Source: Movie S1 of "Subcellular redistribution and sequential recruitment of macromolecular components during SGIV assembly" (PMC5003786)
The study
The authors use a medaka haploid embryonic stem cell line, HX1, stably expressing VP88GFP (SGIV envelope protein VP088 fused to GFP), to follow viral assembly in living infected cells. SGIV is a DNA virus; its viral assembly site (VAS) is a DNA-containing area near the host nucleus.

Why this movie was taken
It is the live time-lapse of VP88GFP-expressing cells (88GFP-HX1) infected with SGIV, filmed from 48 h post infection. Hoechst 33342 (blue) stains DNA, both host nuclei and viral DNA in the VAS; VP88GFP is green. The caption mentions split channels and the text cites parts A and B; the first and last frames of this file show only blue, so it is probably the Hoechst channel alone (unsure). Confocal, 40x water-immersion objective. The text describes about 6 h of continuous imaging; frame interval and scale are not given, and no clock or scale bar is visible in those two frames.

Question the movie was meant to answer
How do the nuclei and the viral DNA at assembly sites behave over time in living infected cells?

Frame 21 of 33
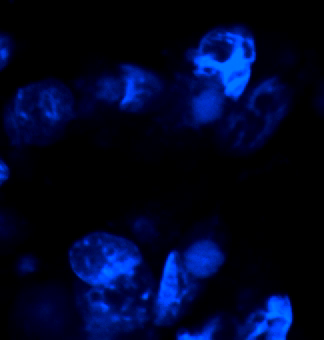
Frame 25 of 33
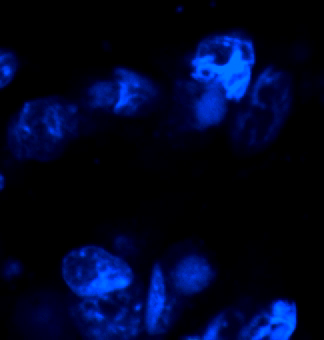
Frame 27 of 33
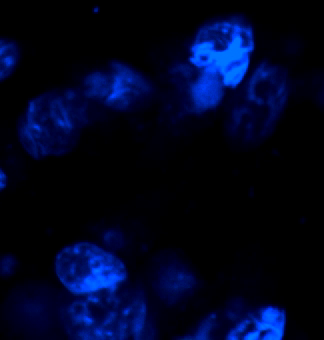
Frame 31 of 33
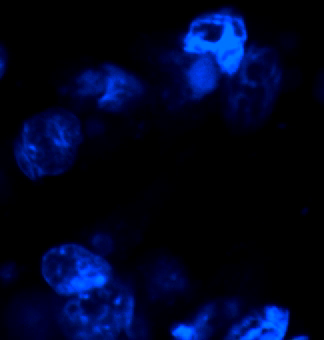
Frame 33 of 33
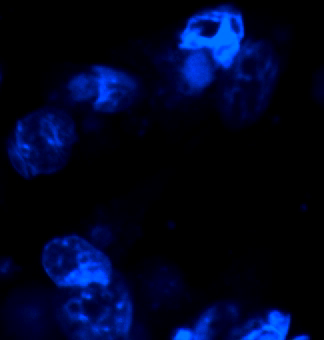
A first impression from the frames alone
Assembly site turns granular, separates from its nucleus, then collapses to a dim speckled patch. Seen: the site is smooth to about frame 21. A dark gap then opens between site and nucleus, the nucleus thins to a sliver, and the site looks mottled by frames 24-26. The nucleus is already much dimmer in frame 26 while the site is still clear; by frame 27 the site drops too, leaving a round dim patch with a few specks to frame 33. The lower oval nucleus stays sharp. Inference: the order (texture change, detachment, nuclear loss, site loss) could be a late disassembly or lytic step, with packaged or clumped DNA left as specks. The strongest alternative is that the rounding cell carried its contents out of the optical section, nucleus first. Light damage in a Hoechst-stained cell is also possible.

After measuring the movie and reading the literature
Virus factory and nucleus fade together, leaving specks
In the one infected fish cell where it was seen, the nucleus and the virus-assembly site fade almost together, leaving a dim disc with a few real specks; the paper calls this release of virus, but the cell leaving the focal plane or dying explains it at least as well, and this movie cannot decide.

What cannot be tested comes first: there is no z-stack, membrane dye, separate GFP movie or second movie, and the event occurs in one cell. Its cause is therefore inferred.

The event is real, but its proposed order is not. For 25 frames the assembly site is a steady bright ball (core 209-244); it then falls to 165 at frame 26, 103 at 27 and 61 at 29. Its wedge-shaped nucleus starts to thin at frame 21 and is essentially gone by 27. Site and nucleus pass half brightness in the same frame, the cytoplasm one frame later. A nearby oval nucleus keeps its brightness, so lamp or global bleaching is not the cause.

Granularity is not an early warning. Relative texture is unchanged until frame 25 and climbs only as the site dims, while absolute texture stays about the same. The remaining specks are genuine: their pattern repeats over frames 28-33 with correlations above 0.9 against a null of 0.33, and differs from the pattern before frame 26.

I lean, at about 45%, towards a retracting cell whose contents leave the optical section. A faint tail pulls in before the loss, though its size depends on the threshold; and the fading wobbles: the nucleus partly recovers at frames 24-25 and the site rebounds 61 to 78 at frame 30, which irreversible DNA loss would not predict. Two of two other nuclei tracked early in the movie also fade strongly. Evidence against is substantial. Neither of those nuclei gained relative texture overall and both kept their own pattern, whereas this site's texture tripled and was replaced. The cytoplasm lagged the site, and a streaky VP88GFP patch persists in Figure 5. Cell death with true loss of stain (about 30%) and the authors' virion release (about 20%) stay open.

The source paper already reports the disappearance of this very site in Figure 5 and prefers virion release. Its panels also show the host nucleus vanishing in the same hour, which the text does not mention. Methods mention no z-stack. EM work reports that most arrayed SGIV virions leave by lysis (PMC4698634), which makes a lytic end plausible without testing it here.

The useful outcome is a caution about one case: in this movie the evidence for site disassembly rests on a single cell in which the nucleus is lost at the same time. Nothing wider should be drawn from it.

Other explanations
1) Death or lysis with real loss of DNA or stain from the cell: about 30%. For: nucleus, site and later cytoplasm lost; near-static specks afterwards; paper's flow data show many Annexin- or PI-positive cells at 48 hpi; PMC4698634 says most arrayed virions leave by lysis. Against: the rebound at frame 30; dying cells in Figure 3 keep strongly Hoechst-stained nuclei; no debris seen; no membrane dye in this movie.
2) Site-specific disassembly with virion release (authors): about 20%. For: Hoechst and GFP both drop at the site; GFP patch persists; ring holds 0.92-1.15 of baseline through frame 26; texture change unlike the fading controls. Against: the nucleus vanishes in the same frames; no clear rise of cytoplasmic Hoechst (maximum 1.15 at frames 20-21, before the site dims).
3) Light damage or bleaching confined to this cell: about 5%. Against: the oval nucleus is flat, the upper-left pair and lacy nucleus are roughly stable or brighter in frames 24-32.
4) Compression making the specks: very unlikely, they persist at r>0.9.

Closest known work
Nearest: PMC5003786 (source, opened) reports the disappearance of this same site and reads it as virion release. Left as new: only that the host nucleus is lost in the same frames, and that stable specks remain; both in 1 cell. PMC4698634 (opened by passages): EM of SGIV in grouper cells, nucleus compressed to the edge, paracrystalline arrays at the site boundary, most arrayed virions released by lysis; no live endpoint. PMC4541339 (opened by passages): fixed SGIV sites with Hoechst. PMC11285858 (opened by passages): time-lapse rounding, area loss and lysis in mimivirus-infected amoebae, phase contrast. PMC4985154 (opened, four search words gave no match): live vaccinia factories. PMC12817895 (opened by passages, only reference list returned): cites the source. Searches: checks.

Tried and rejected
Global bleaching or laser drop: rejected, oval nucleus flat. Specks as noise: rejected by persistence. Texture as an early warning: rejected. Simple blur of a smooth body: disfavoured, 0 of 2 fading nuclei and not the dim second site gained relative texture. Own earlier statements corrected: the whole cell does not fade strictly together, the ring lags; the lacy control nucleus does have a site beside it; the size of the retraction depends on threshold. Not used: late half-width (noisy) and nuclear areas after frame 27 (contaminated). Limit: compressed 8-bit video with a nonlinear colour map; intensities are ordinal, not DNA amounts.

